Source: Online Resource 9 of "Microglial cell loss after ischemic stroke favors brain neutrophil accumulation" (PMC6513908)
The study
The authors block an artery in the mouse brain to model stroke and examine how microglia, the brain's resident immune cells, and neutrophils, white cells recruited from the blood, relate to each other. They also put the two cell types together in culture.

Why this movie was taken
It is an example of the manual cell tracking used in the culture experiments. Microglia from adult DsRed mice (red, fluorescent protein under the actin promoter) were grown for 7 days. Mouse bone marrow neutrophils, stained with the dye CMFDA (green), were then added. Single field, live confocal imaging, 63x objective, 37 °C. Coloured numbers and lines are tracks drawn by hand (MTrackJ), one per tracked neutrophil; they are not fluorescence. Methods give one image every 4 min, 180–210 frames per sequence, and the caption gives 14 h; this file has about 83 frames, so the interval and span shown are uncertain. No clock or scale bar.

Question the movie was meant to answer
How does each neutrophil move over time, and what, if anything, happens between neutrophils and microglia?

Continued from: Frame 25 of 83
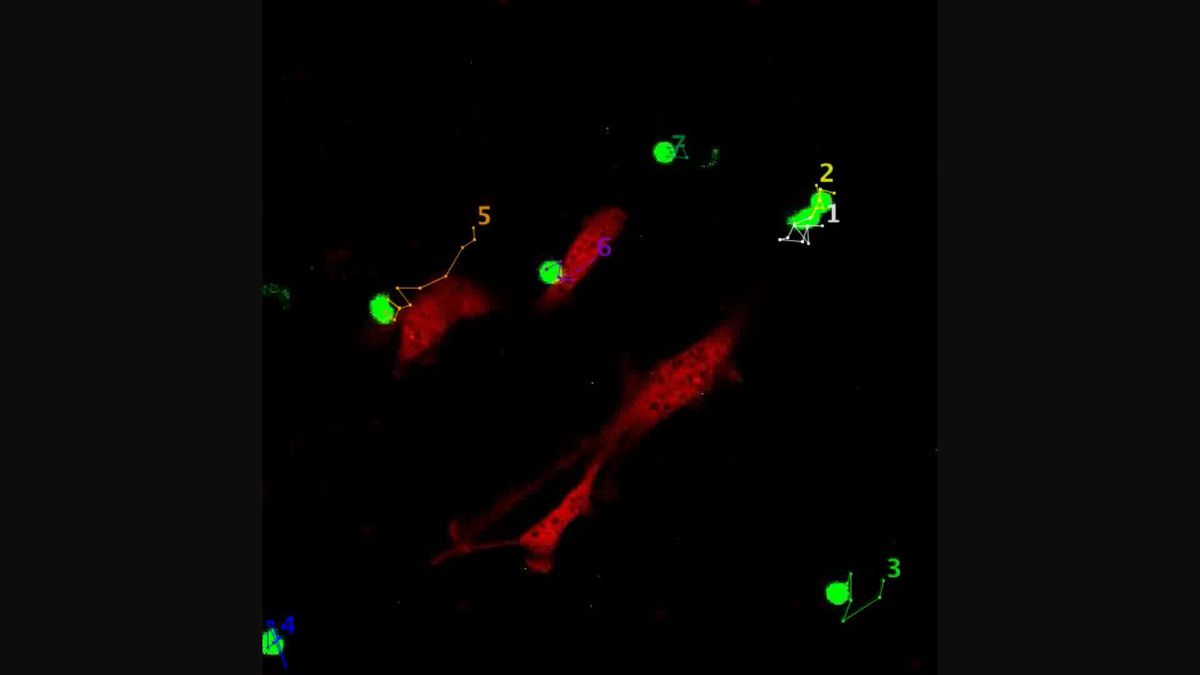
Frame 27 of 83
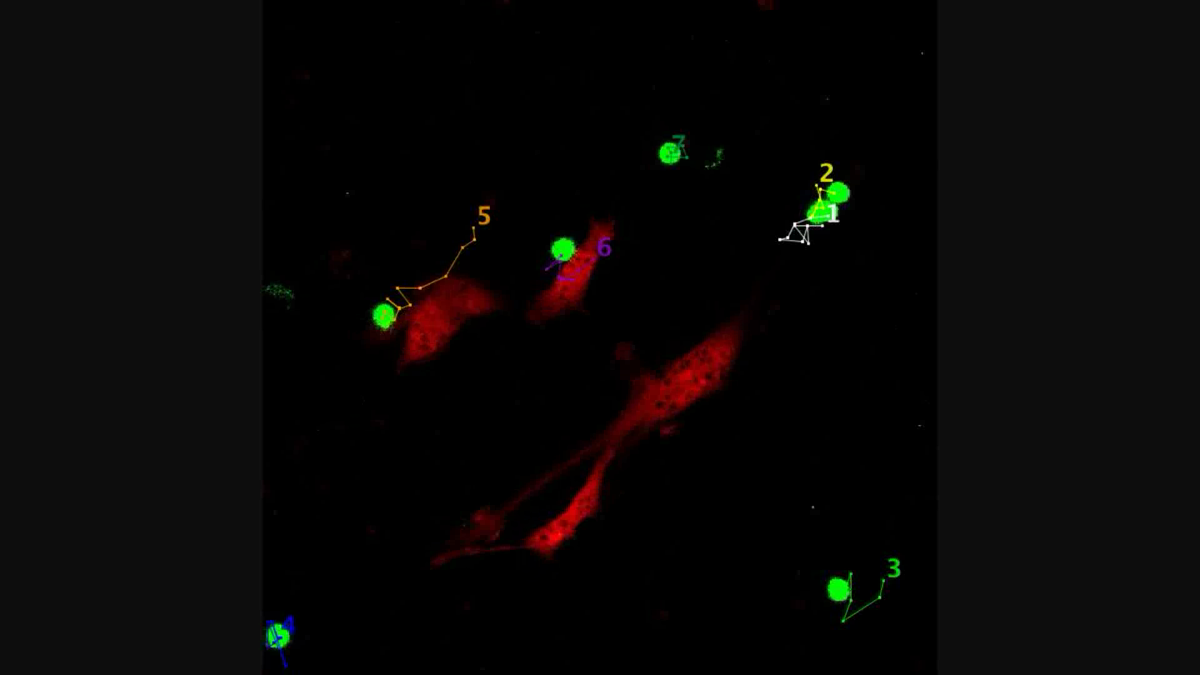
The microglia bearing neutrophil 6 reverses polarity yet again, so the body shift I described last time was not a commitment to move. Its rounded upper lamella collapses to a narrow spike while vacuole-bearing cytoplasm refills and broadens the opposite end, probably as contraction at one pole accompanies new protrusion at the other. Neutrophil 6 travels the other way, along the flank toward the withdrawing end, staying round and touching only the edge. Rearward cortical flow dragging a surface-bound cell would fit, as would its own crawling; either way it remains outside.

The large microglia's leading process now shows itself beyond neutrophils 1 and 2: a trace of DsRed appears just past neutrophil 2, and the 3D reconstruction at this time shows the process passing the pair and ending in a broad lamella. The pair therefore sits along a process rather than at its tip. The same cell's flank spike with a dim bulb, and a far process tip drawn back, reach no neutrophil.

Neutrophil 5 rounds up beside its microglia's faint margin without leaving. In pair 1 and 2, the elongated cell rounds against its partner and the two swivel while remaining in contact. Neutrophils 3 and 7 barely travel.

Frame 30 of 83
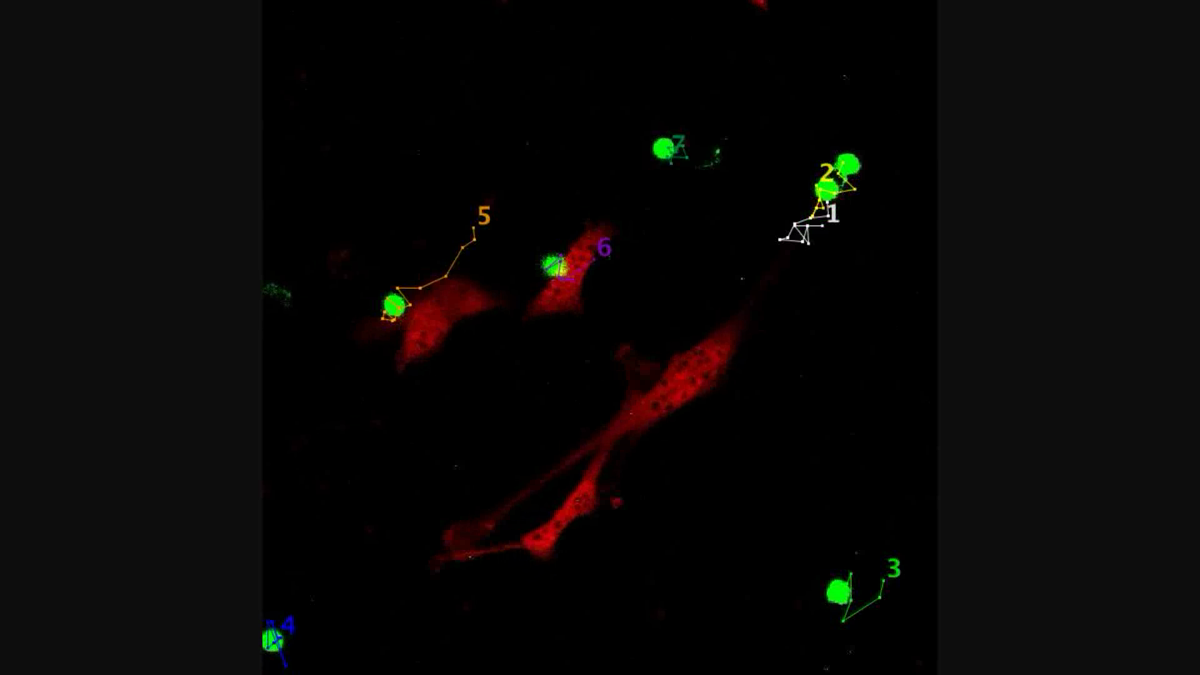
Neutrophil 6 reverses along its microglia's flank and is drawn partly over the cell again. It slides toward the broadening lower end, and its inner side comes to overlap DsRed while its outer side stays bare. This tightens contact, but a similar overlap has reversed before, so it fits adhesion or at most an open cup. The move is toward the protruding pole, so rearward cortical flow is a poor explanation this time; the neutrophil's own crawling or a pull from the reshaping cell is more likely.

Neutrophil 5 shrinks and dims again over its microglia's faint margin, then recovers nearer the brighter body, more consistent with movement out of focus than digestion.

Neutrophil 1 pushes out a dim lobe and withdraws it, weakening the third-cell idea. The pair swivels and largely separates while shifting away from the large microglia's body along the line of its process. A dim DsRed patch beyond neutrophil 2 and a brighter stretch of the process behind the pair show that the process still spans them, so they have moved outward on it rather than escaped. That cell's flank spike broadens into a ruffle and re-forms as a bulb, while the far process re-extends.

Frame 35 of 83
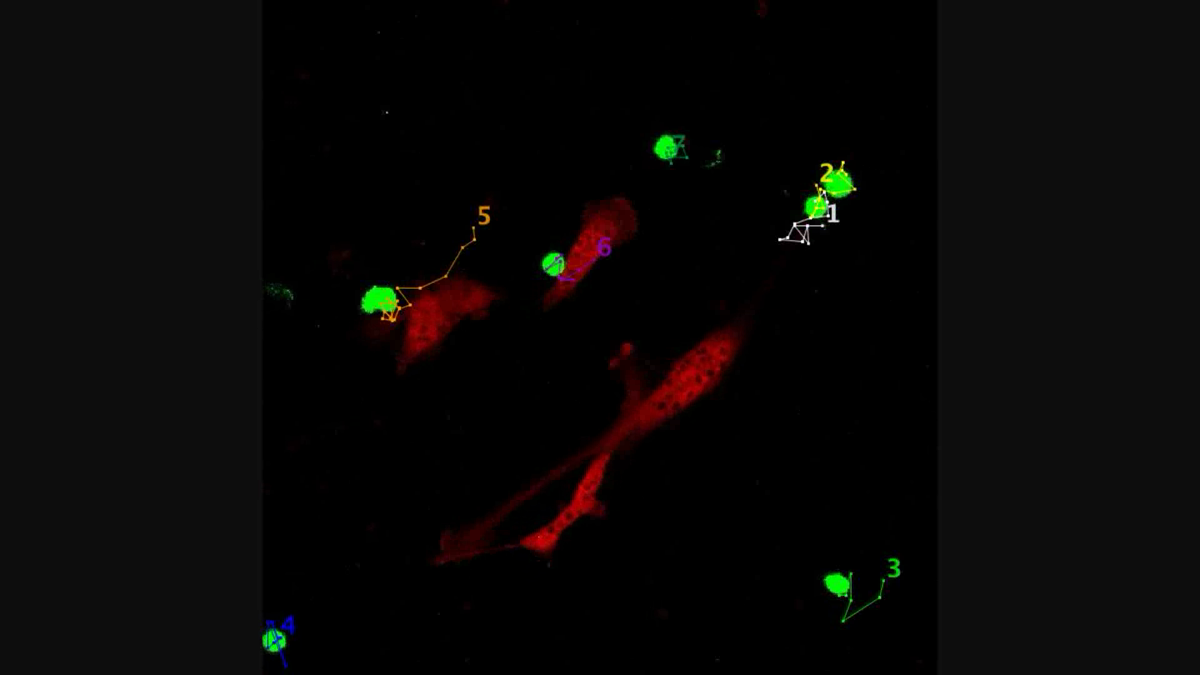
The microglia bearing neutrophil 6 switches its protruding pole again, and neutrophil 6 is not carried with it. A thin tail, then a bulbous lamella, forms at the lower end and is lost just as a rounded lamella opens at the upper end. That lamella enlarges while the opposite end tapers, as if the two poles compete for protrusive actin. Neutrophil 6 loses its overlap before this switch, then stays round at the flank in edge contact as the cell shifts past it. The renewed overlap was therefore not progressive engulfment.

Neutrophil 5 broadens into a lobed shape, rounds and shrinks over its microglia's faint margin, then spreads outward again. This could be repeated spreading and rounding as well as the focus shifts I favoured; it remains active but does not leave.

Neutrophils 1 and 2 rejoin and change shape together, so their separation was temporary. A DsRed ruffle appears for two steps just beyond neutrophil 2 and is gone by the end; it fits the actively protruding end of the large microglia's process, which passes the pair. Neutrophil 3 forms a brief pointed end with little travel. The large microglia's flank protrusion narrows to a stalk with small bulbs, touching no neutrophil.

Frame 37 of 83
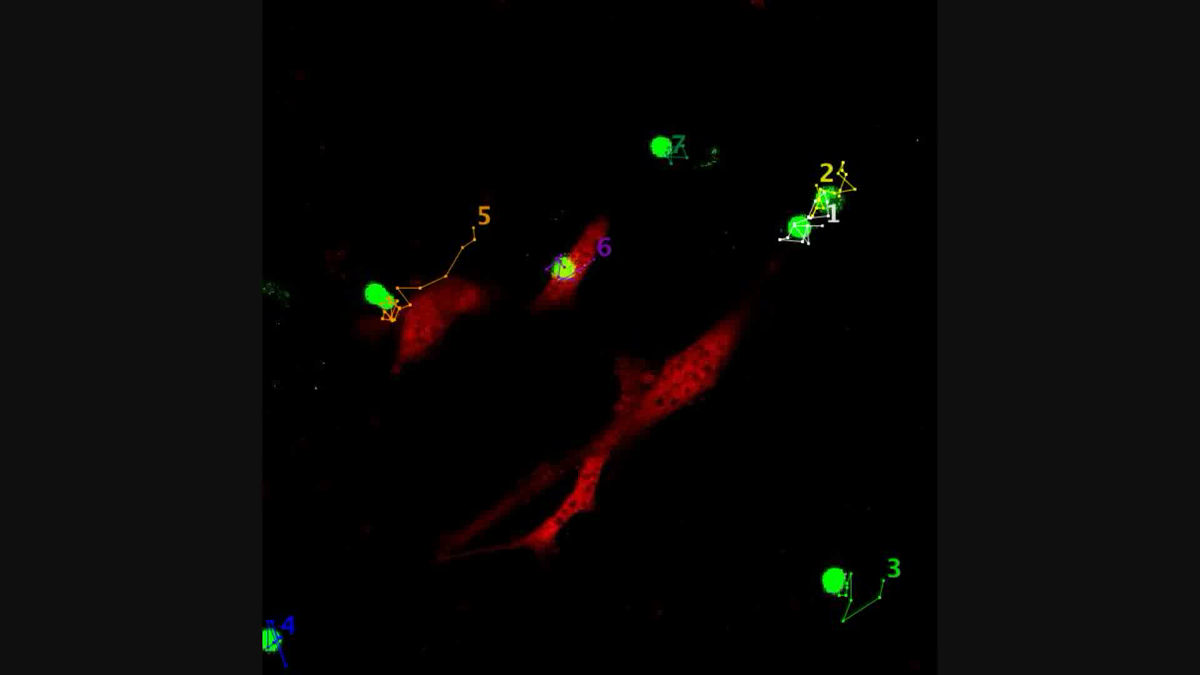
Neutrophil 6 is drawn from edge contact back over its microglia, renewing the close contact it had lost. It first slides from the flank onto the tapered lower end, then up to mid-body, as the microglia's rounded upper lamella collapses and leaves a spindle. CMFDA and DsRed now overlap strongly across most of the neutrophil. This could be microglial cytoplasm above or below it, or the start of a phagocytic cup; no enclosing rim is visible and similar overlaps have reversed, so engulfment is not established. Contraction of the microglia could be pulling on the adhesion, though the neutrophil's own crawling remains possible.

Neutrophil 5 rounds and shrinks, then stretches away from its microglia with a narrower end still toward it, as if tethered at the rear.

Neutrophils 1 and 2 shift together toward the large microglia, back along its process. In this plane the process ends in a dim spot short of neutrophil 1, but the 3D reconstruction shows it continuing past both, so the pair is moving along it. Neutrophil 2 becomes dim and grainy, probably from focus. The large microglia's stalked protrusion spreads into a broad ruffle.

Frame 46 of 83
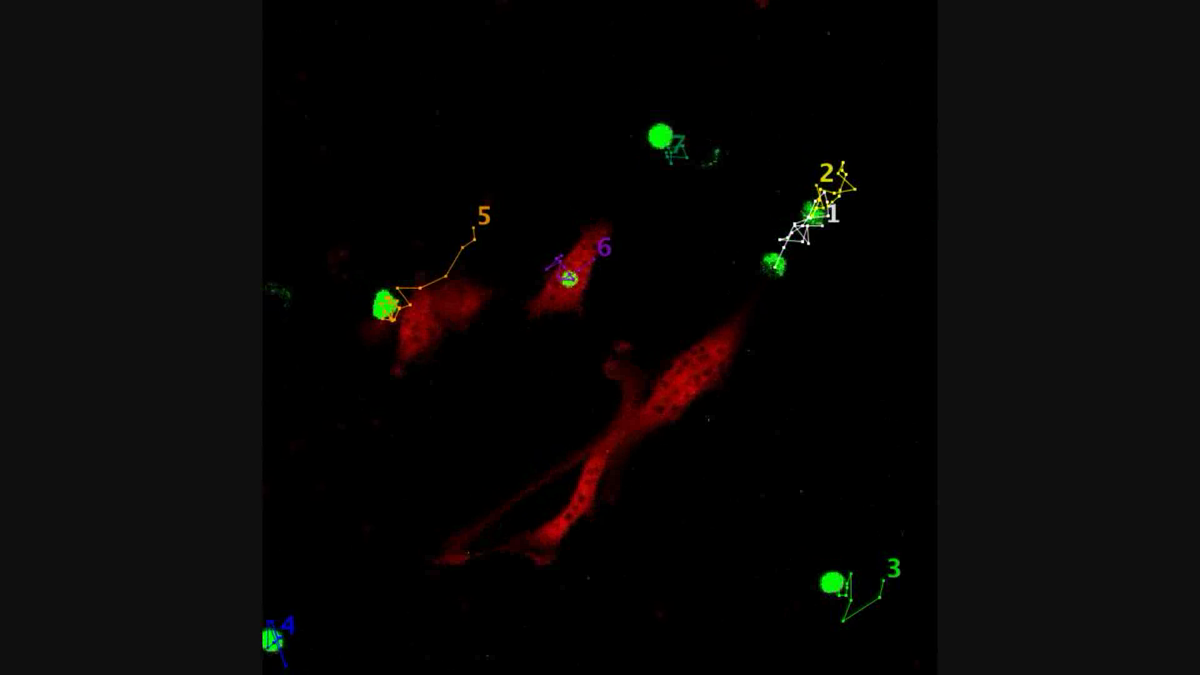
The microglia bearing neutrophil 6 has probably now engulfed it. Within the first steps the neutrophil's CMFDA signal contracts from a bright disc to a patchy one of about half the area, with dark spots, and it then stays inside the body with DsRed all around it. It no longer slides to the flank, even as the microglia extends and broadens its lower end. The 3D reconstruction agrees: the neutrophil that had bulged from the flank is now sunk in the microglia, with only a small patch at the surface. Closure of an actin-driven cup followed by phagosome shrinkage would fit, though the patch means full closure is not shown.

Neutrophil 1 leaves neutrophil 2, which stays behind, and moves toward the large microglia along its faint process, turning grainy as it goes. In depth the process stays extended past neutrophil 2, so it is not simply reeling in: neutrophil 1 travels along a standing process. Rearward actin flow in the process could carry it while bound, and its own crawling along the process isn't excluded.

Neutrophil 5 compacts and spreads again at its microglia's rim, still held. Neutrophil 7 makes a short move without microglial contact.

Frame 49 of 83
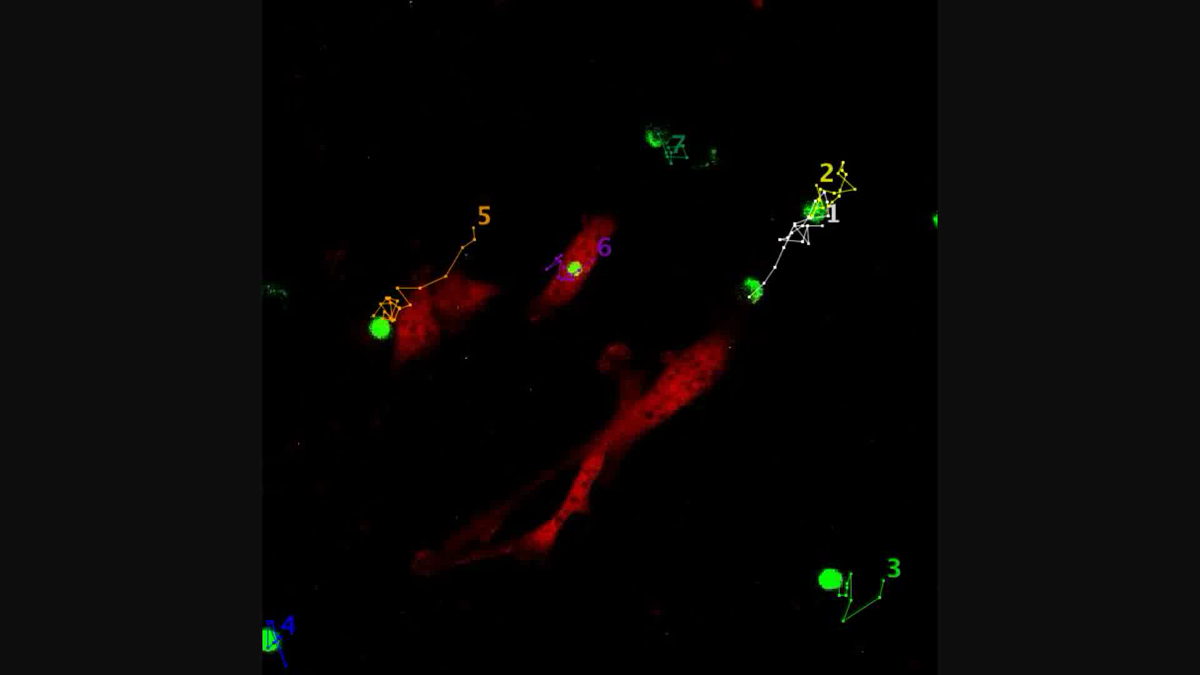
The large microglia's process now appears to be delivering neutrophil 1 to its body. The neutrophil advances about 12 µm in some 15 min, close to 1 µm/min, along the line of the process. The body's leading end draws back more slowly at the same time, so the gap narrows only partly. The process itself stays extended past neutrophil 2, which does not move, so whole-process shortening is a poor explanation. Rearward actin flow carrying a bound cell fits better; in other cells this flow runs at 1–5 µm/min and carries bound particles inward along thin protrusions (PMC2518865). Slow crawling along the process remains possible.

Neutrophil 6 behaves increasingly like internal cargo. Its microglia opens a rounded upper lamella, cytoplasm moves into it and the lower end narrows, and the CMFDA body shifts slightly the same way, staying surrounded by DsRed instead of sliding to the flank as before. Its persistent CMFDA does not show digestion.

Neutrophil 5 rounds up and slips along its microglia's faint margin, still nearby. Neutrophil 7 dims and turns grainy without a microglia, probably another focus shift, given its earlier recovery.

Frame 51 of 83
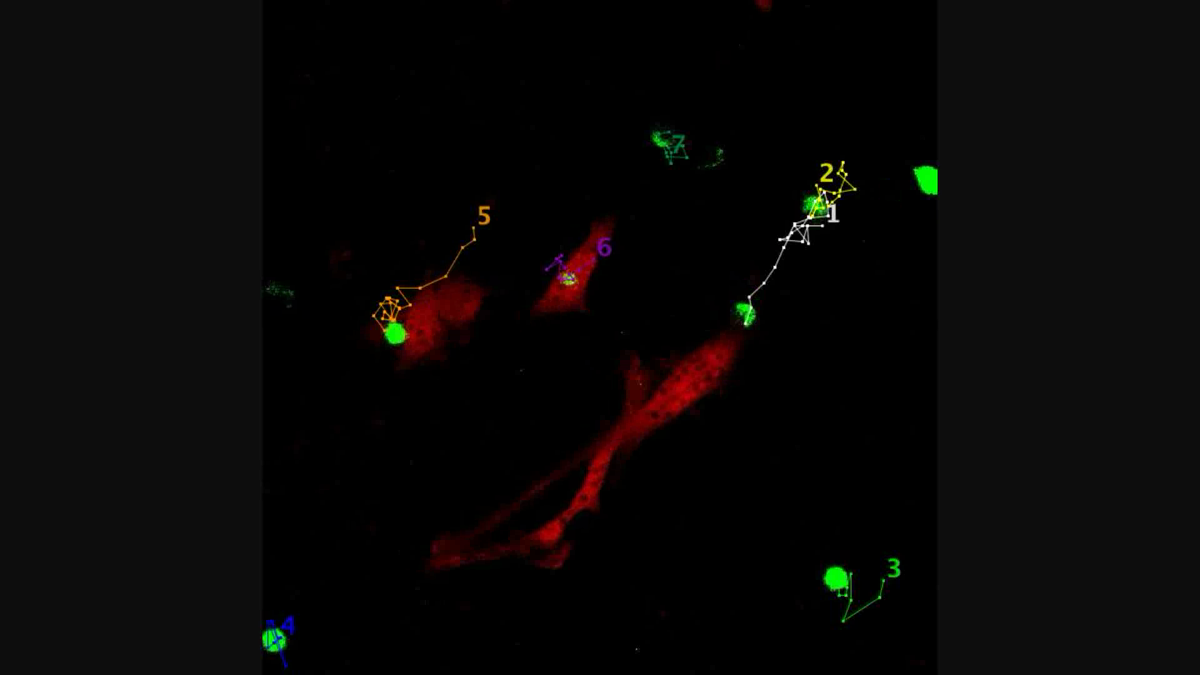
Neutrophil 1 has nearly reached the large microglia's body. It keeps advancing, but the microglia's leading end no longer draws back and even edges forward, so the remaining gap shrinks to a narrow space. Continued transport along the process would fit, now met by the advancing body; the neutrophil's own crawling could contribute. Neutrophil 1 is dim and grainy without a clear leading edge, which slightly favours being carried. No cup is visible, and neutrophil 2 still stays behind on the far part of the process.

Neutrophil 6 again moves as cargo would: its microglia narrows the upper end and broadens the lower, and the CMFDA body shifts the same way, surrounded by DsRed. Its signal becomes dimmer and patchier, possibly early breakdown in a phagosome, though focus could contribute.

Neutrophil 5 slips inward to overlap its microglia's rim, still bright and round. An untracked neutrophil crawls in elongated near neutrophil 2, then moves back out without contacting any microglia, showing that some neutrophils remain motile and free.

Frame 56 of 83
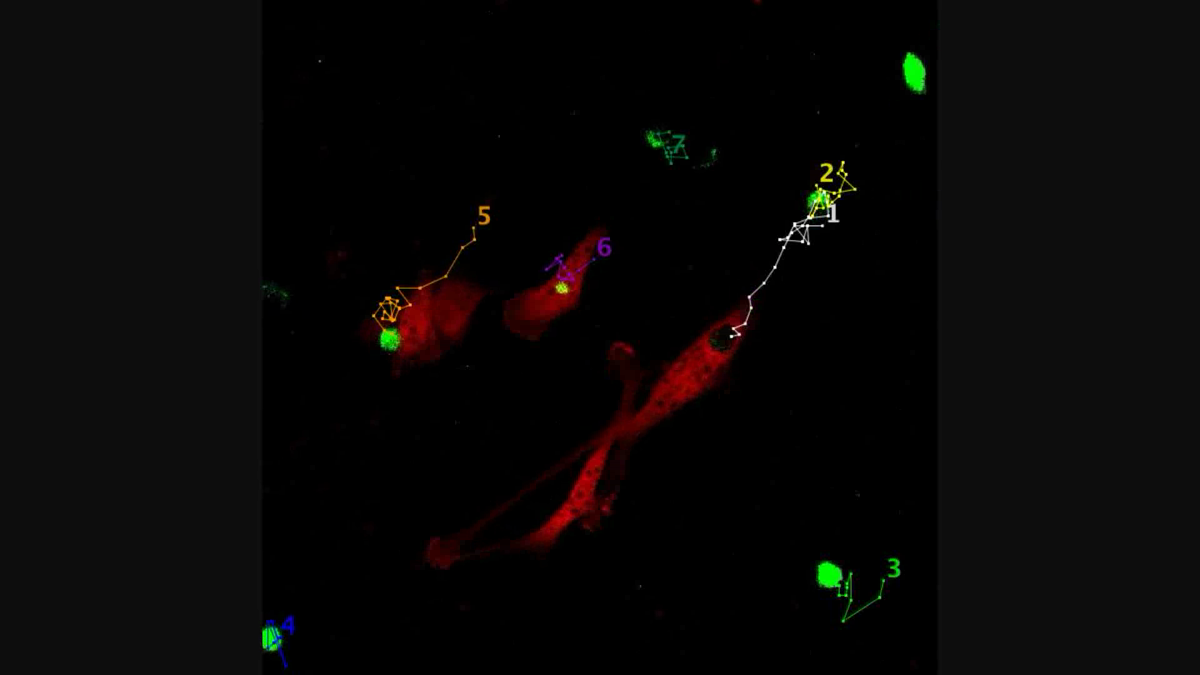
The large microglia engulfs neutrophil 1, the clearest uptake so far. The neutrophil first touches the leading tip, and by the next step, about 5 min later, DsRed cytoplasm surrounds it and extends beyond it. A 3D section of this field at that moment shows the neutrophil sunk in the microglia, enclosed at the sides and below with a small patch still at the upper surface, so the cup may not be fully sealed yet. The neutrophil then occupies a round space that excludes DsRed, as expected of a phagosome, and shifts slightly deeper. The process that delivered it still extends outward to neutrophil 2.

Its CMFDA, already patchy, thins to a partial rim and then nearly disappears within about 15 min while the space persists. Acid quenching of this fluorescein-type dye, or dye loss from a damaged neutrophil, could explain such quick fading; the contents moving out of focus is also possible, so digestion is not shown.

Neutrophil 6, by contrast, keeps its signal as a small, compact body and shifts toward its microglia's broadening lower lamella, again like internal cargo. Neutrophil 5 stays held at its microglia's rim, and neutrophil 2 remains where neutrophil 1 left it.

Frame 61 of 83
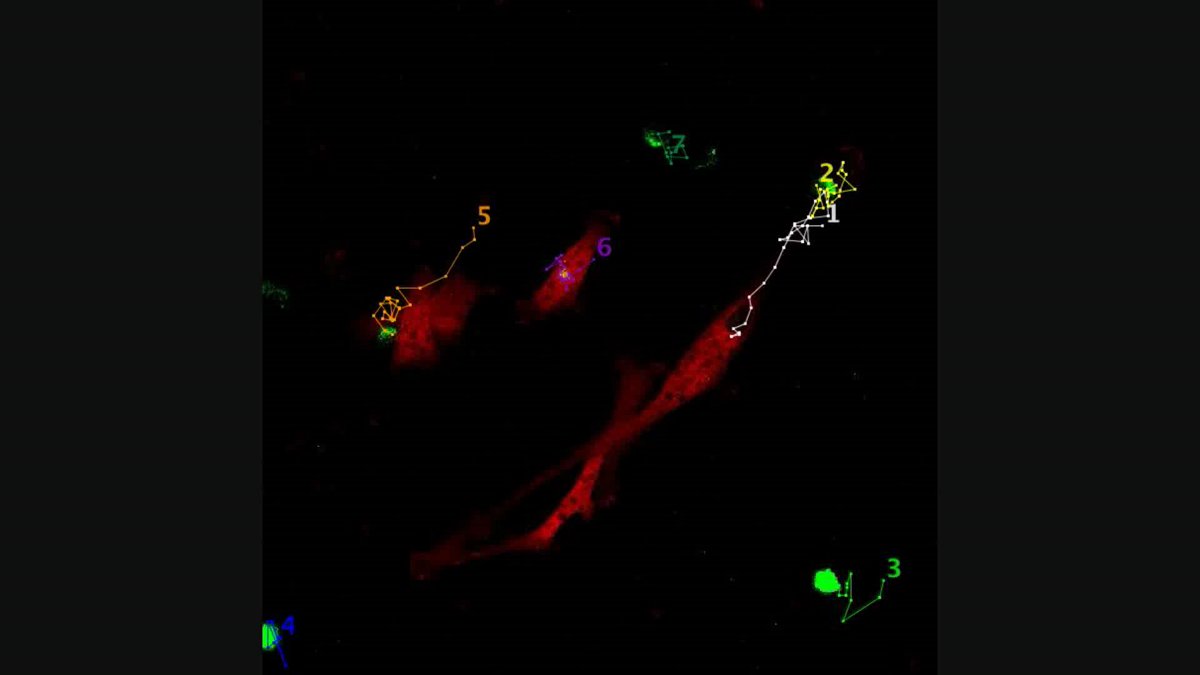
The large microglia keeps the cargo space where neutrophil 1 was enclosed and lengthens its leading tip toward neutrophil 2. The space is carried several micrometres toward the new tip with the advancing cytoplasm, as an internal compartment would be, and becomes narrower while staying essentially free of CMFDA. This fits a closing or shrinking phagosome, although a change of plane could also narrow it. Lasting signal loss fits dye quenching or release but still doesn't prove digestion.

A curved DsRed edge appears just beyond neutrophil 2 in the last two steps. In the 3D reconstruction the same microglia's process runs past neutrophil 2 and ends there in a lobed lamella, so this is its protruding rim. Neutrophil 2, on that process, only jostles in place.

Neutrophil 6's CMFDA dwindles to a speck deep inside its microglia as that cell loses its lower lamella, consistent with breakdown or quenching in a phagosome. Neutrophil 5 dims abruptly and recovers only partly at its microglia's rim; earlier recoveries make uptake premature to claim. An untracked bright neutrophil crosses the field at roughly 3–4 µm/min and leaves, several times faster than neutrophil 1's approach.

